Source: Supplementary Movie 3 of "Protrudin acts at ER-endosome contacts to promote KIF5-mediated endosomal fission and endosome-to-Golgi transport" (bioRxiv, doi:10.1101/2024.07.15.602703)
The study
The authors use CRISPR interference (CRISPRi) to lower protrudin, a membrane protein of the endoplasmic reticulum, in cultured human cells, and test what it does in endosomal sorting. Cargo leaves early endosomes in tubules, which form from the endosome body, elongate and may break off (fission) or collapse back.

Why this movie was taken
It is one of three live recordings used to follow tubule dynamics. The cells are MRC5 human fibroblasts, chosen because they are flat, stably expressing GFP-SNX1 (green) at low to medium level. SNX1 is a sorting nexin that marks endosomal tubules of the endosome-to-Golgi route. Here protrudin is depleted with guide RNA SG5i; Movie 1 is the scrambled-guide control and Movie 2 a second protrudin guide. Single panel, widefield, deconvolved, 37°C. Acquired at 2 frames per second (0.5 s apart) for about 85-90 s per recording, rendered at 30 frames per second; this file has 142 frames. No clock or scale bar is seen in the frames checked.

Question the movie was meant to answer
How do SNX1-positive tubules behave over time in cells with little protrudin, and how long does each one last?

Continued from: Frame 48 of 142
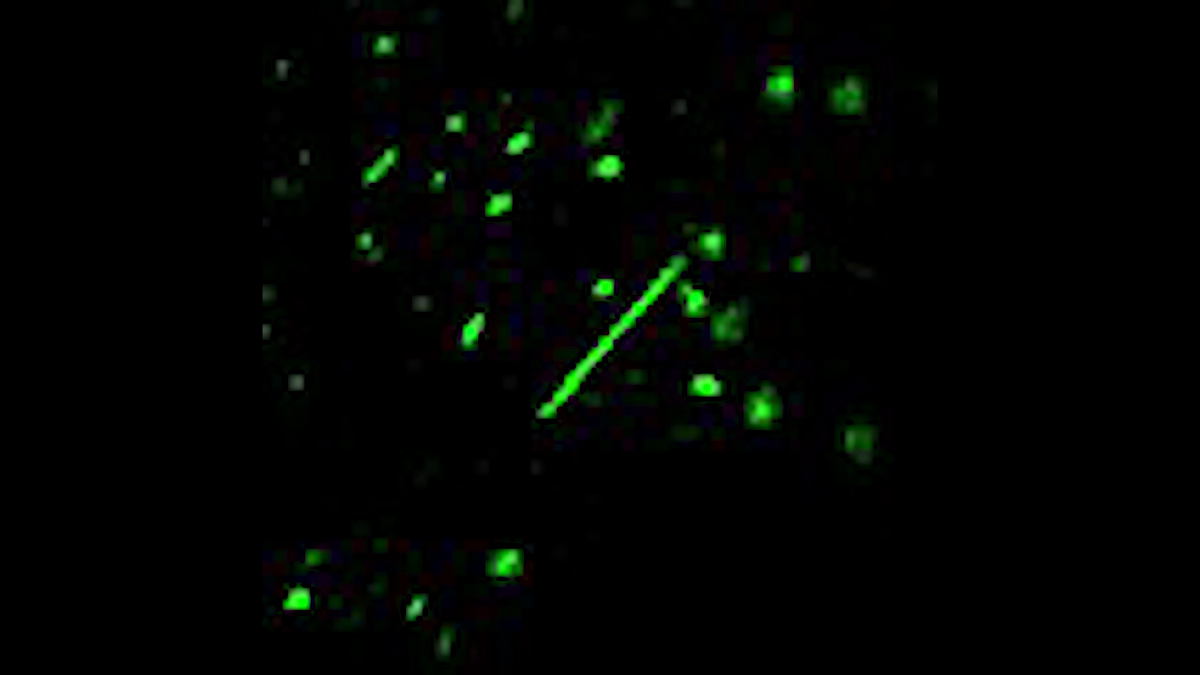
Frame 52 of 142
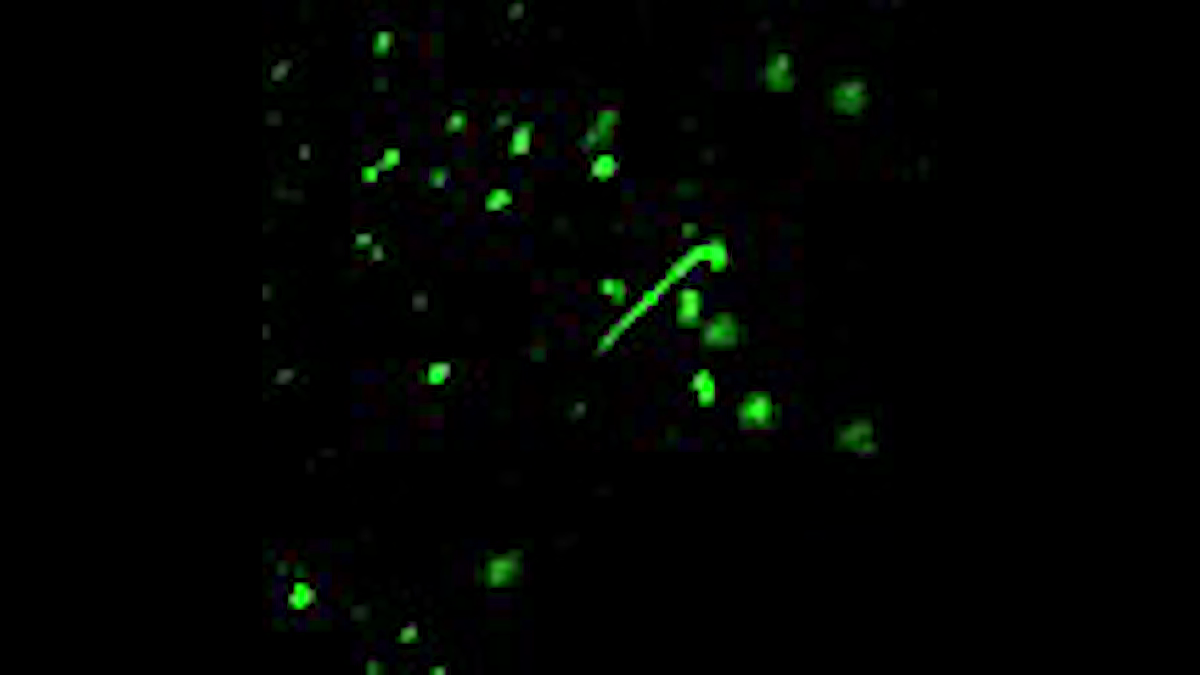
The long SNX1 tubule is now shortening toward an endosome instead of growing, and by 20.5 s of age it appears joined to it. The free end creeps inward for half a second, pulls in rapidly over the next half-second with a faint trailing wisp, then slows. As it pulls in, the opposite end advances to the rounded endosome, and by 1.5 s SNX1 runs continuously into a hook there. This favours retraction into a parent body through a tether too sparsely coated to see, making my scission reading weaker. Docking with another endosome, or simple overlap, would look similar. Loss of motor pull would let membrane tension draw the tubule back; the bend could be slack membrane or a curved track. No large fragment is released.

In the upper-left group, an elongated endosome narrows into two lobes with a thin bridge that persists for the last half-second, consistent with constriction before fission but not yet separation. One very long-lived tubule still fits, without proving, a fission defect after protrudin loss.

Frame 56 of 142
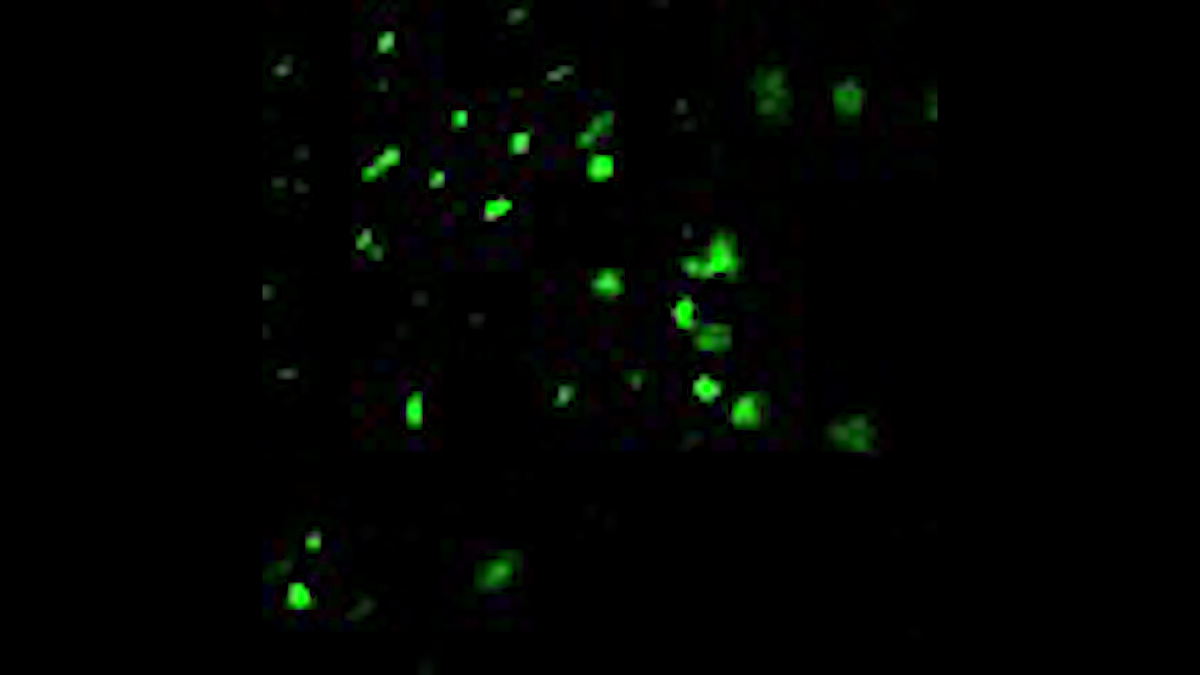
The long SNX1 tubule now collapses, after lasting about 22 s. In the first half-second its free end barely moves while the shaft thins and SNX1 builds up at the endosome. The shaft then dims and shortens by about a fifth, halves in the next half-second, and slows to a short lobe on a larger, brighter body. Membrane and coat are probably flowing home under tension, though some SNX1 may dissociate or leave focus. The last stub swings off the old straight track, as expected if motor attachment is lost. The body gains SNX1 and no large fragment remains, so my scission reading now looks wrong: this was probably one long-lived tubule that ended by retraction, which fits, but does not prove, impaired fission.

A neighbouring endosome extends a tail that vanishes within a half-second as a faint spot appears farther out, a candidate release. In the upper-left group, the two lobes regain a thick SNX1 bridge, so that constriction did not proceed to fission.

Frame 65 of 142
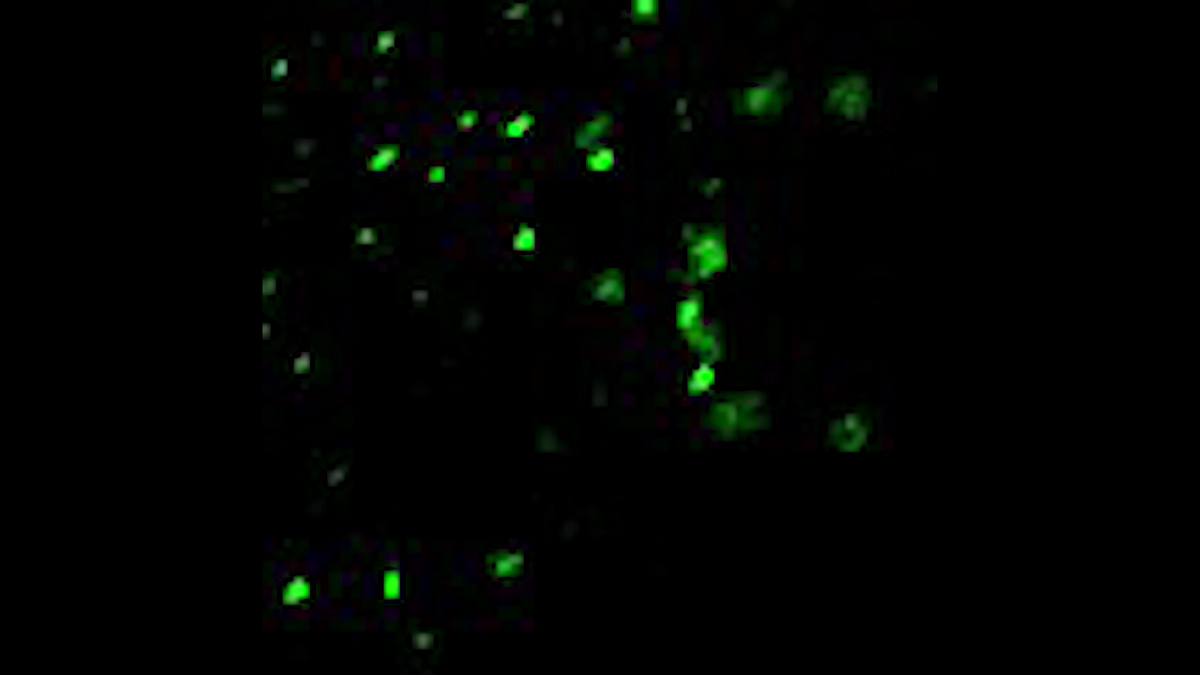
The parent endosome has finished reabsorbing its long tubule: within 1.5 s the residual lobe merges into the body, and no comparable tubule regrows over the next 3 s. SNX1 stays unevenly distributed on the body, probably as membrane subdomains, which supports retraction over release.

The compact endosome at lower left of the group resumes travelling. It creeps for about 2.5 s, then accelerates into a sustained run toward the bottom endosomes, as if motors engaged after a pause; it drags no visible tubule.

The bottom endosome stretches, and a second later a small SNX1 fragment lies just beyond its drawn-out side. The fragment moves straight away from the body over the next second, then stays as a separate spot for at least 2 s, close to where a fainter spot already lay, while the body becomes compact. Release of a carrier fits best, one of the better fission candidates so far, though the final spot could be the older one brightening. In the upper-left group, the lobed endosome shortens into one body, completing its failed constriction. Low protrudin therefore still permits probable fission alongside collapse, and frequencies need the control.

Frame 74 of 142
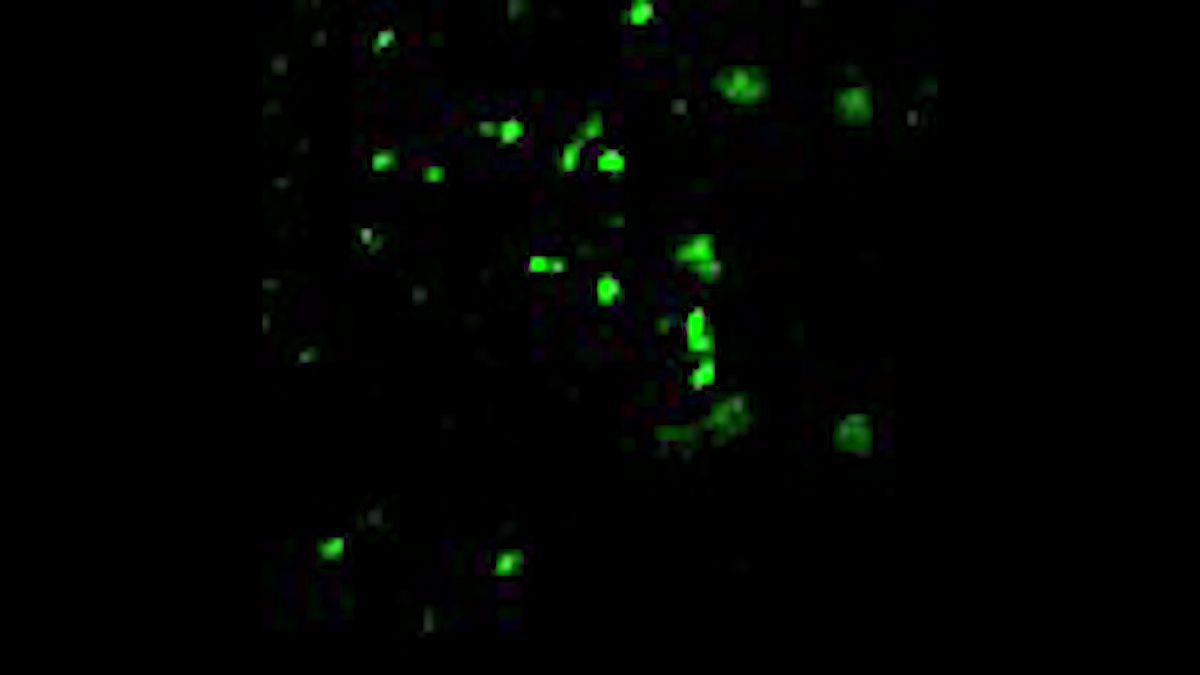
The endosomes are forming short-lived and persistent extensions side by side, and none clearly ends in fission. From the large endosome at the top of the central chain, an SNX1 strand reaches the elongated endosome below within about 1.5 s, then draws back to a thick stub over the next 1.5 s. That fits a tubule losing its pull and collapsing, although brief contact between the two would look similar. The dim endosome at the chain's lower end pushes out a lobe within about 1 s and keeps it for at least 3.5 s across a faint, narrowed junction, a candidate for stalled scission.

In the upper group, a dim, elongated endosome lying against a compact one brightens and lengthens by about a third over 2 s into a straight SNX1 tubule. Over the last 1.5 s or so its middle dims and narrows, leaving two lobes joined by a weak bridge: constriction, or local loss of coat. It is a different body from the failed constriction at the outer edge of the group, which stays single.

One bottom endosome runs out of view. Another drifts downward, then reverses into a sustained run, probably by switching between opposing motors. A small carrier comes to abut an endosome without proven fusion.

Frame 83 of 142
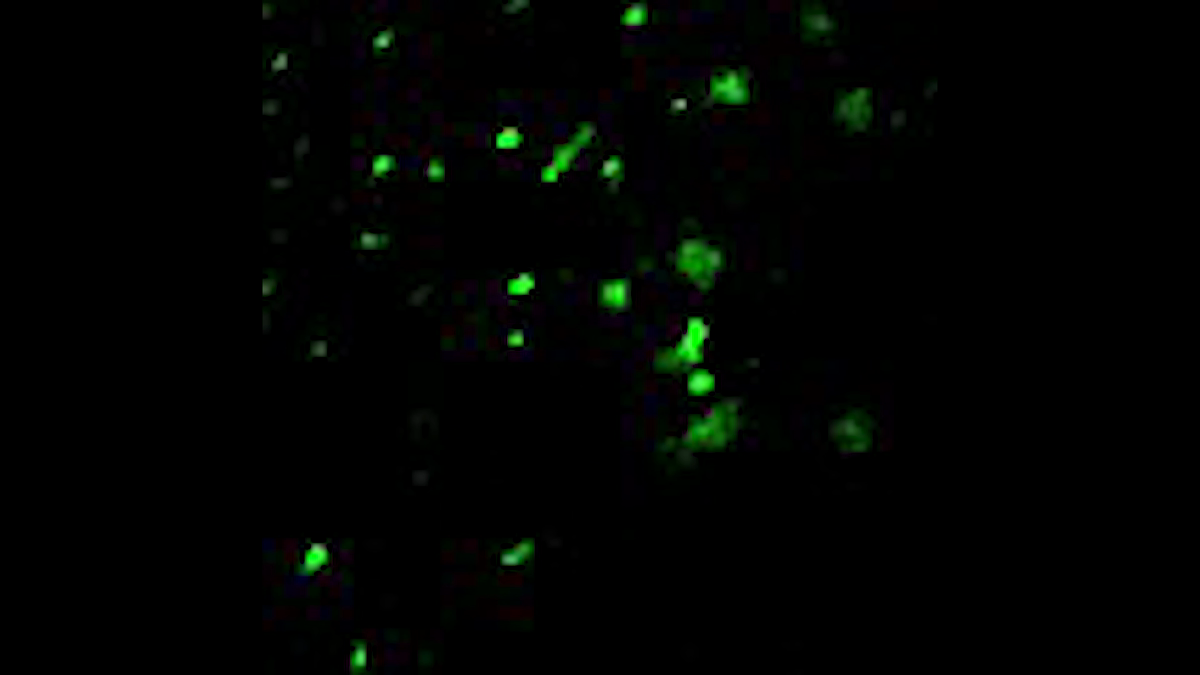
The endosomes resolve two apparent constrictions without fission. In the upper group, the two-lobed endosome keeps its weak bridge for the first half-second, then by 1.5 s SNX1 fills it into a straight, continuous tubule that holds nearly constant length for at least 3 s. The neck was evidently membrane with little coat, or out of focus; steady tension, perhaps from motors, would keep it straight.

The dim endosome at the chain's lower end likewise restores SNX1 to its junction, then draws most of its extension inward by 4.5 s. My stalled-scission reading now looks weaker than slow collapse after about 8 s. Higher in the chain, the large endosome absorbs its stub within 1.5 s.

A small carrier first drifts from the chain's elongated endosome, then turns back toward its lower end as that endosome extends a lobe. By 3.5 s a faint strand meets the body, suggesting docking, though fusion is unproven. Both long and short extensions can therefore end by retraction, which fits inefficient fission after protrudin loss but still needs the control.

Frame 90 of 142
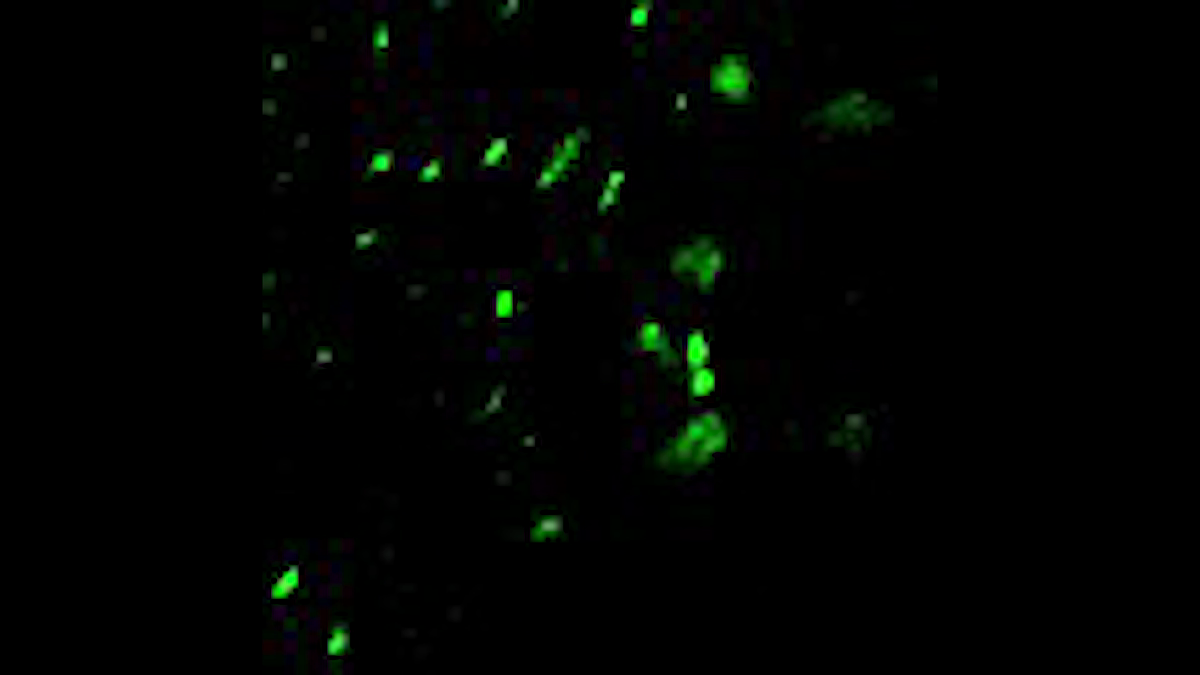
The endosomes now converge by transport and make contact, while one holds a long tubule without breaking. A compact endosome runs to the central chain and by 2 s spreads into an arc beside it, with a bright SNX1 spot at its trailing end. The spot separates and fades over the next second, then the body compacts again: candidate fission of a carrier, or a thread reabsorbed out of sight. The side carrier I thought was docking on the chain's elongated endosome parts from it and meets this newcomer, so any earlier docking was probably transient.

In the upper group the straight tubule stays about the same length, now continuous for at least 6.5 s. Its neighbour slowly grows a tail that narrows in the middle, still joined.

At upper right, a dim endosome moves onto its neighbour, which then broadens: possible fusion, or overlap. A small carrier accelerates and stretches in its last step, as motor pulling predicts. Persistence fits slow fission after protrudin loss but needs the control.

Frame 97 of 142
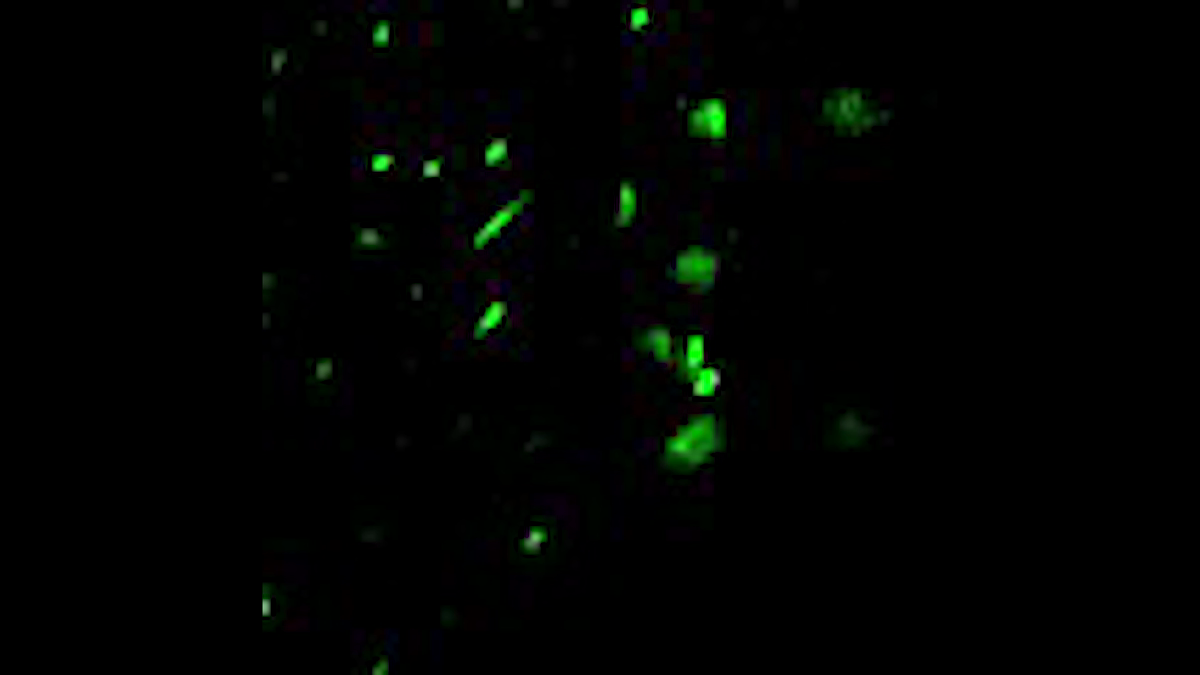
The upper group's straight SNX1 tubule now travels as one unit: after about 1 s of little movement it jumps along roughly its own axis in a half-second, slows, and has nearly stopped by the end. It shortens by about a fifth as it jumps, then regains its length once it slows, as if its trailing part were drawn up and stretched out again. Only a faint SNX1 haze trails it for a moment and no parent body remains behind, so I should not have read it as held in place. It is probably a free tubular endosome or carrier hauled by motors, and its persistence does not by itself show failed scission.

Its neighbour fills the narrowed neck with SNX1 within a half-second, stays continuous for another 1 s, then shortens, bends and re-extends along a new axis. That argues against fission. Below, a compact endosome gradually draws out a tail that remains attached.

The small carrier that had stretched continues a sustained run past the bottom endosome, alternately elongated and compact, as motor transport predicts. The large top endosome shifts toward the chain, where two touching bodies briefly blend, then look distinct, suggesting contact or overlap more than fusion.

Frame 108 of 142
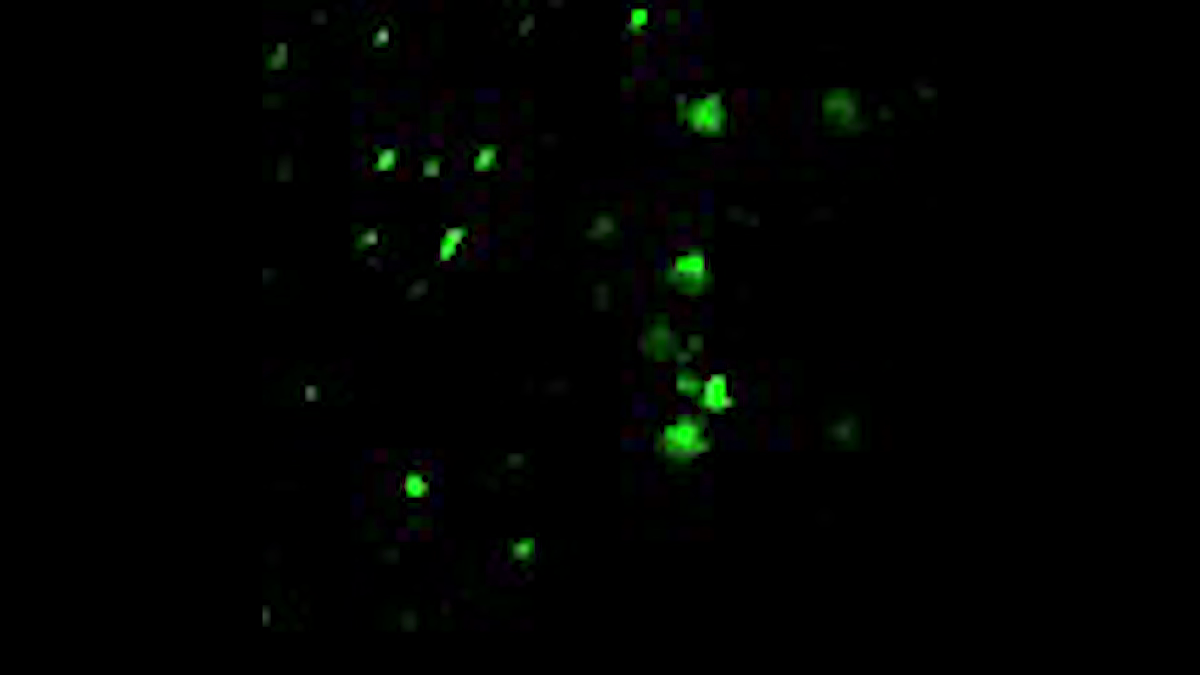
The upper group's travelling SNX1 tubule now recoils, about 14 s after its coat became continuous and about 19 s after it first straightened. It creeps along its axis with slow shortening for 3.5 s, then loses nearly a third of its length within 1 s at its leading end, and the remainder moves on in the same direction. No fragment is left there, so loss of motor pull and recoil fits better than fission.

The endosome below it keeps nearly still for 2 s, then makes a sustained run with its narrow end leading. It rounds up as it goes, as expected if motors grip the tip and the body catches up.

Between this group and the chain, an endosome turns and extends sideways; within 1 s a faint streak, then a discrete spot, lies farther out while the body dims. This is a good fission candidate, though defocus or an unseen tether remains possible. In the chain, the upper touching body dwindles as a strand links it to the dim endosome, then breaks into spots: possible fission. Low protrudin does not visibly rule out either fate.

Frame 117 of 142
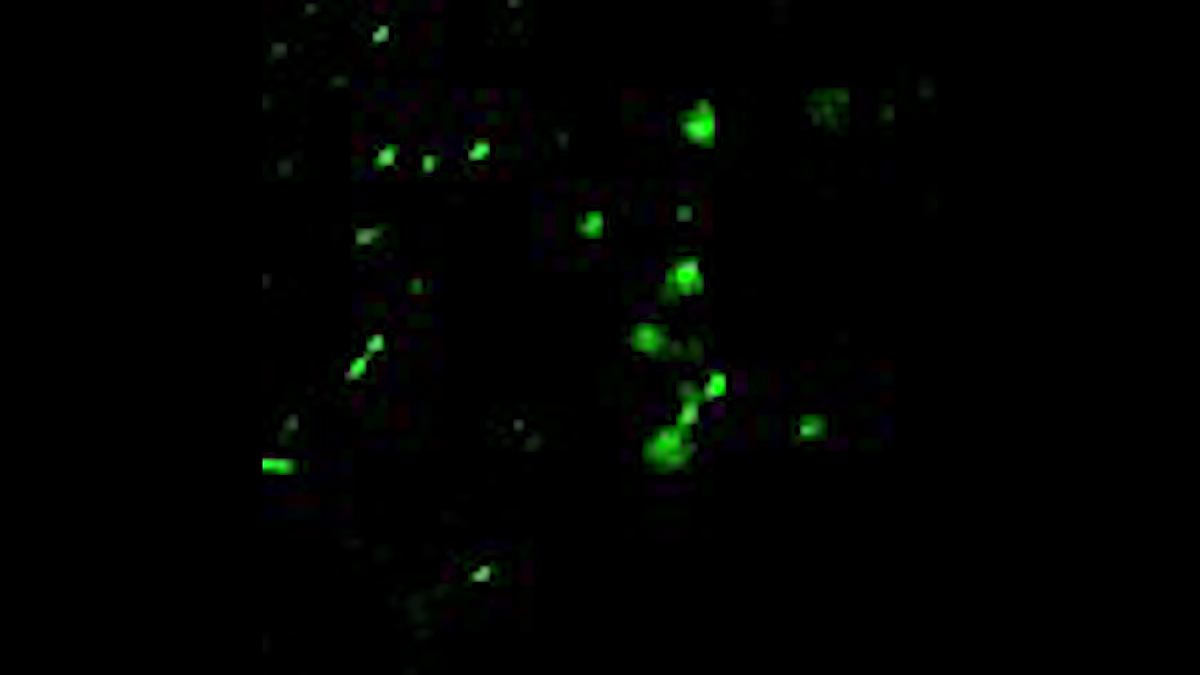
Motor transport dominates this interval, and the upper group's shortened SNX1 tubule re-extends as it travels. It stretches a thin tip forward within a half-second, then spreads its SNX1 into a straight tubule again as it runs for about 2.5 s and almost stops. Its recoil was therefore a pause in tubulation, not a lasting collapse, as expected if motors let go and then took hold again. The dim spot in its wake was already there, so nothing was evidently shed. Once stalled, the tubule narrows into two lobes over the last 1.5 s but keeps a thin bridge: possible constriction without separation. The compact endosome that had run ahead of it keeps going, lengthening along its path, and reaches the edge of view.

In the chain, one bright endosome extends a lobe for about 2 s; a second later the lobe is gone and a strand lies between it and the large endosome below. Release and handover would explain this, as would a new tubule from either body. The endosome beside the chain regains its SNX1 signal, so its earlier dimming was probably defocus and no longer supports fission.

